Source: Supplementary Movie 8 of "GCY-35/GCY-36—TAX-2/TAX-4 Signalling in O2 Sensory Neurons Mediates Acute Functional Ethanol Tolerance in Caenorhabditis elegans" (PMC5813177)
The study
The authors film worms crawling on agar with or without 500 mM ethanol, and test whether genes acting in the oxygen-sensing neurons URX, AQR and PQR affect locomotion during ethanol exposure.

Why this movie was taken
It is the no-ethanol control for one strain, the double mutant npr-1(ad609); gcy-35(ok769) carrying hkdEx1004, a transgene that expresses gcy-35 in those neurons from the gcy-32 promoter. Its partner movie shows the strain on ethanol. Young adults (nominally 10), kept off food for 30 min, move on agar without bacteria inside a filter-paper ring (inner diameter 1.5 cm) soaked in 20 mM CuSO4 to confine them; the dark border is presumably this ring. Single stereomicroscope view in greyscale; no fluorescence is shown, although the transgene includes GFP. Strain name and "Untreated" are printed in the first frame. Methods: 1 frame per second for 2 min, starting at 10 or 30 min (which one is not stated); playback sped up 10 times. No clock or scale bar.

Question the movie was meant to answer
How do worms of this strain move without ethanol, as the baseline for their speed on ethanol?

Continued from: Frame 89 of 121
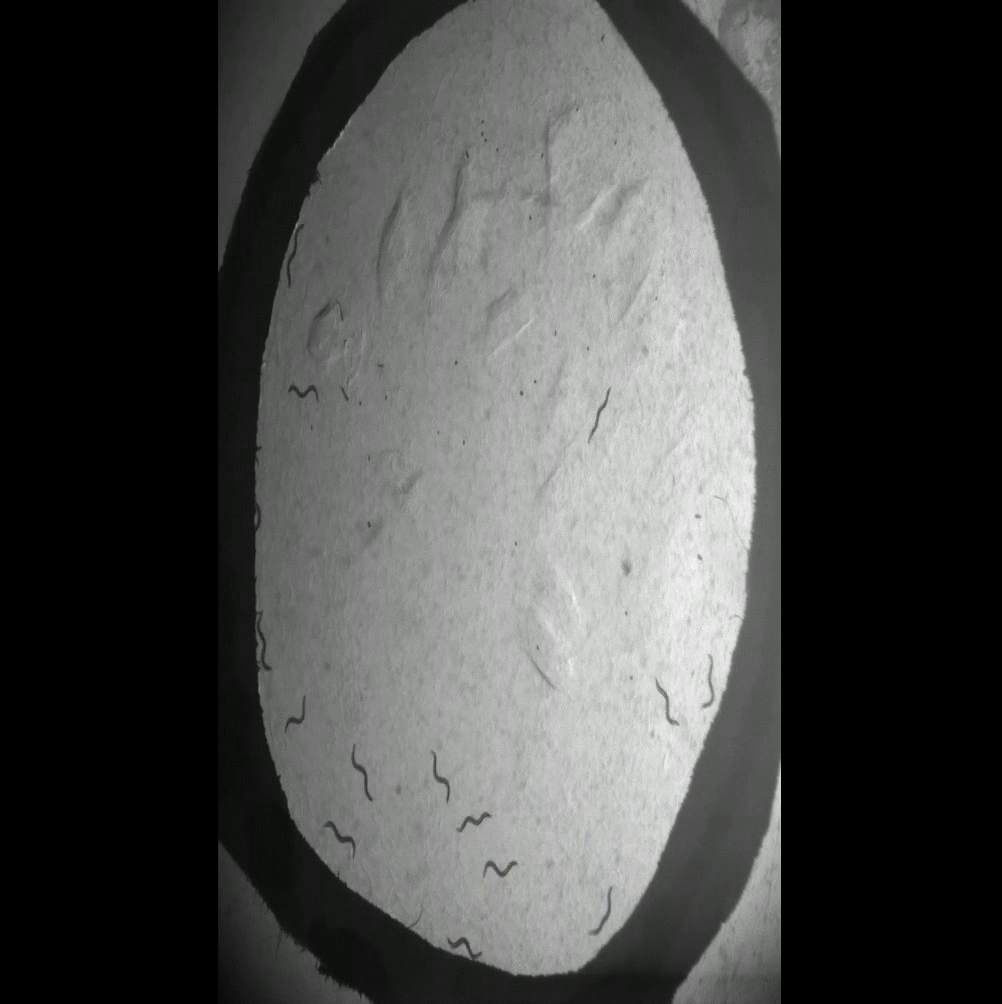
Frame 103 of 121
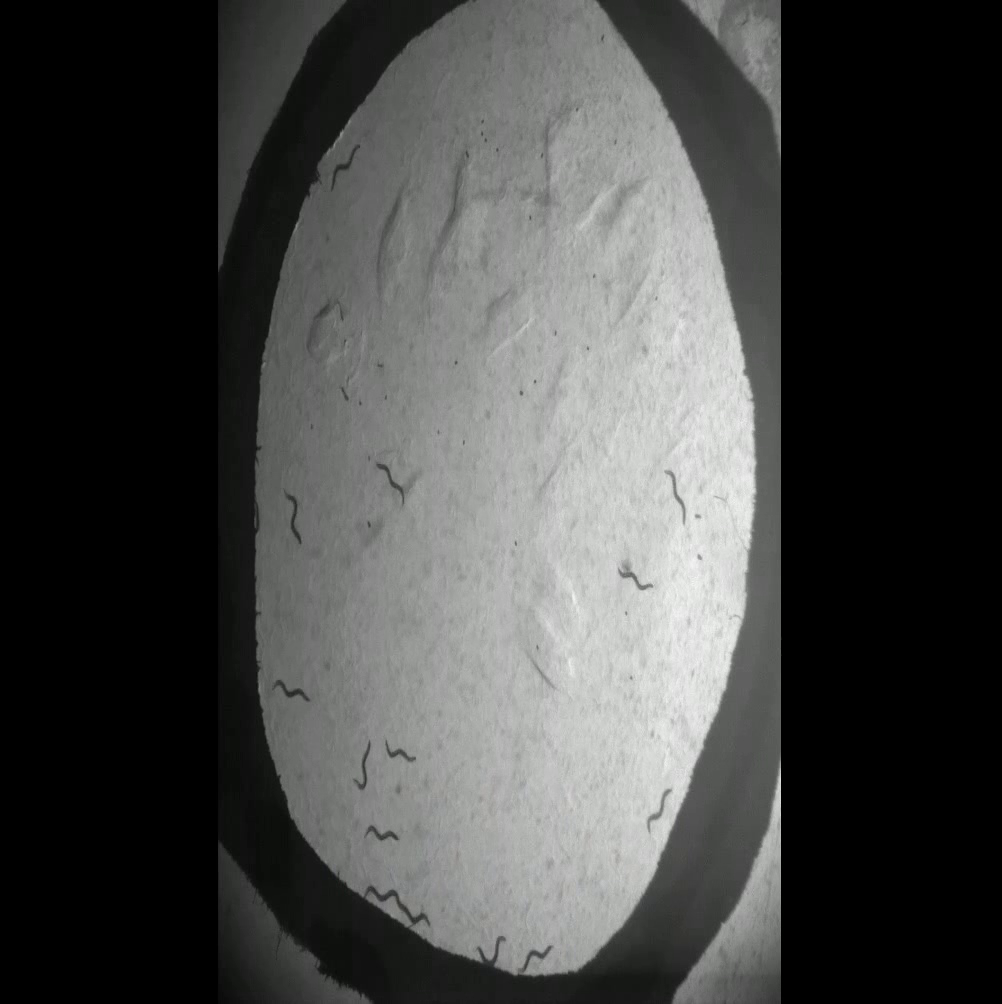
The worms keep their untreated baseline: steady runners, including the central one, shift about 3 mm in 14 s (roughly 0.2 mm/s), slightly below the fastest runs of the last interval but within the range already seen.

Contacts form and break quickly. One worm moving inward crosses a second, then within a few seconds meets a third that has just curled back on its course; that encounter tangles briefly and separates by the end. Near the lower border, two worms from opposite directions meet at their leading ends, overlap and slide past each other within about 5 s. Continued locomotion through touch suggests these brushes are only weak stops, and supports the view that loss of NPR-1 function does not hold worms together off food.

At the barrier, responses differ. One worm lingers about 4 s, hooks and leaves along a new heading; another stays about 5 s, then runs off. A third follows the edge before veering inward. ASH-sensed copper and touch both remain plausible triggers.

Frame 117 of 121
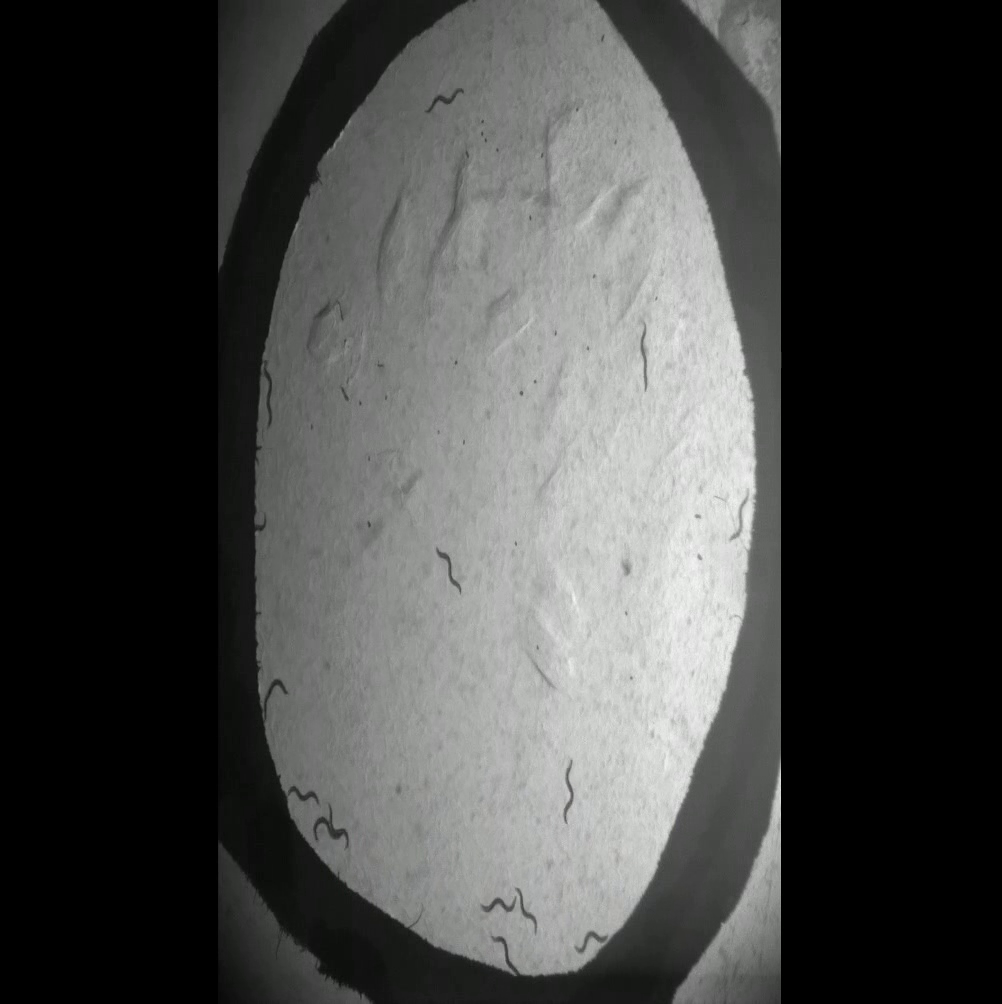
The worms keep their untreated baseline to near the end of the movie, though individual rates still vary: one runner covers about 4.5 mm in 14 s (0.3 mm/s), while the central worm advances just over 2 mm. With regular body waves throughout, motor circuit and muscle show no decline, although GCY-35's contribution cannot be isolated from this strain alone.

Near the lower border, two worms meet and one folds over the other; they remain tangled for at least 5 s, barely displaced, while a third slips past along the edge. Touch, the water film or missing NPR-1 function could each prolong this contact, so quick separation is common but not universal. The fastest runner also ends against a worm that had followed the barrier.

Barrier responses stay mixed. One worm leaves the lower edge on an inward run, another skirts it, and a third reaches the side, bends deeply and lingers about 9 s without leaving. ASH-sensed copper probably interrupts forward drive there, but touch may contribute.

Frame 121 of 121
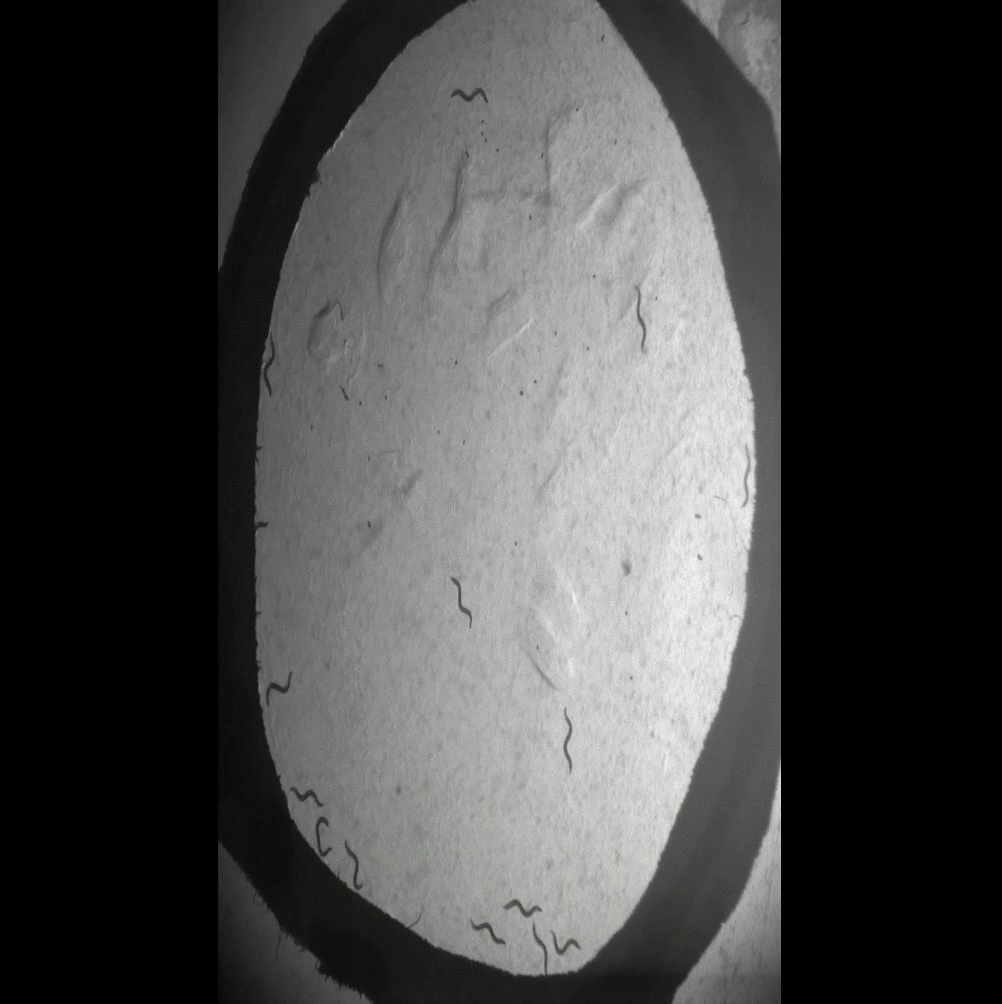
The worms finish the movie still crawling at their untreated baseline. Clear runners cover about 0.6-0.8 mm with intact waves; because the last frame repeats the one before, this motion took nearer 3 s than 4, giving about 0.2-0.25 mm/s. Apparent one-second stops are therefore not pauses in motor drive.

The tangle near the lower border resolves: the bodies first slide into line, then part, one straightening along the edge while the other stays bent in a C. The fast runner also slides clear of the worm it had met, runs on to the border and draws up beside another animal, while the worm it met carries on a short way inside the edge. Thrust from the body wave again probably overcomes the water film, so even the longer contacts look temporary, and nothing resembles a settled clump.

At the side, a deeply bent worm opens into an S and draws off the barrier, as expected once a turning bias relaxes; others track the edge, and a short end of the worm under the paper still sticks out. About two thirds of the worms end within a body length of the border, so average speed for this strain will include many turns and contacts as well as free runs.

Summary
Young adults crawl by alternating contraction along the body wall, normally timed by cholinergic and GABAergic motor neurons. Forward circuits drive runs, while reversal and head-bending circuits redirect them. Oxygen signalling through GCY-35 in URX, AQR and PQR is presumably restored and can modulate these circuits; without NPR-1 function, one brake on that network is missing.

The first ten frames are black, so the recording starts at frame 11, when 14-15 worms lay scattered with regular waves, one curled in a loop that soon opened. Steady runners kept to roughly 0.2-0.3 mm/s from then to the end. Reversals, pauses and deep turns interrupted them. A pair travelled joined near the centre for about 12 s before frame 51, then separated by frame 59. At frames 61-75 one worm backed from the barrier and coiled, while another slipped under the paper and stayed there; a crossed pair by the barrier persisted until about frame 80. By frame 121 about two thirds of the worms were near the border, most still moving.

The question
The movie answers it for this strain. Without ethanol, the worms move actively, in smooth sinusoidal forward runs broken by brief reversals, omega-like turns, pauses, contacts and edge-following. Worms more than about one body length from the border average 0.20-0.24 mm/s, with no decline over about 110 s. Near the border they average only 0.12-0.15 mm/s, so as worms gather there the mean over all tracked animals slips from about 0.19 to 0.16 mm/s. This is a change in where the worms are, not in motor capacity. Frames 23-37, 37-51, 61-75 and 103-117 show the runs best.

The paper's other untreated movies, measured the same way over their second half, give similar open-arena speeds: wild type 0.19, *npr-1* 0.21 and *npr-1; gcy-35* 0.19 mm/s, against 0.22 here. This strain on ethanol gives about 0.12. So the baseline shows no large effect of GCY-35, and the ethanol slowing stands out from it. Each value is one movie, scaled from a stretched ring, so small differences mean little. The unstated start time adds uncertainty.

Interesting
First, contacts end although NPR-1 function is missing. Pairs stay joined for seconds to about 20 s, then part (frames 51-61, 75-89, 117-121). Off food, crawling may overcome attraction and water-film adhesion. That contacts end is clear; the cause is uncertain. Compare contact durations with wild type and *gcy-35* mutants, on and off food and at different oxygen levels.

Second, worms meeting the barrier back up and coil, skirt and linger, or in one case go under it: from about frame 50 that animal has an end at the paper, and from about frame 72 only a loop or end shows. Differing copper concentration, approach angle or ASH state could explain this. The variety is clear, copper's role only probable. Test copper-free rings, and image ASH calcium.

Third, worms shift toward one end: about half occupied the lower half at frame 11, but about 13 of 15 at frame 61 and 11 of 15 at frame 121. This could reflect a chemical, moisture or light gradient, edge retention or chance. I am moderately sure of the shift, unsure of a bias. Rotate plates and track replicates.

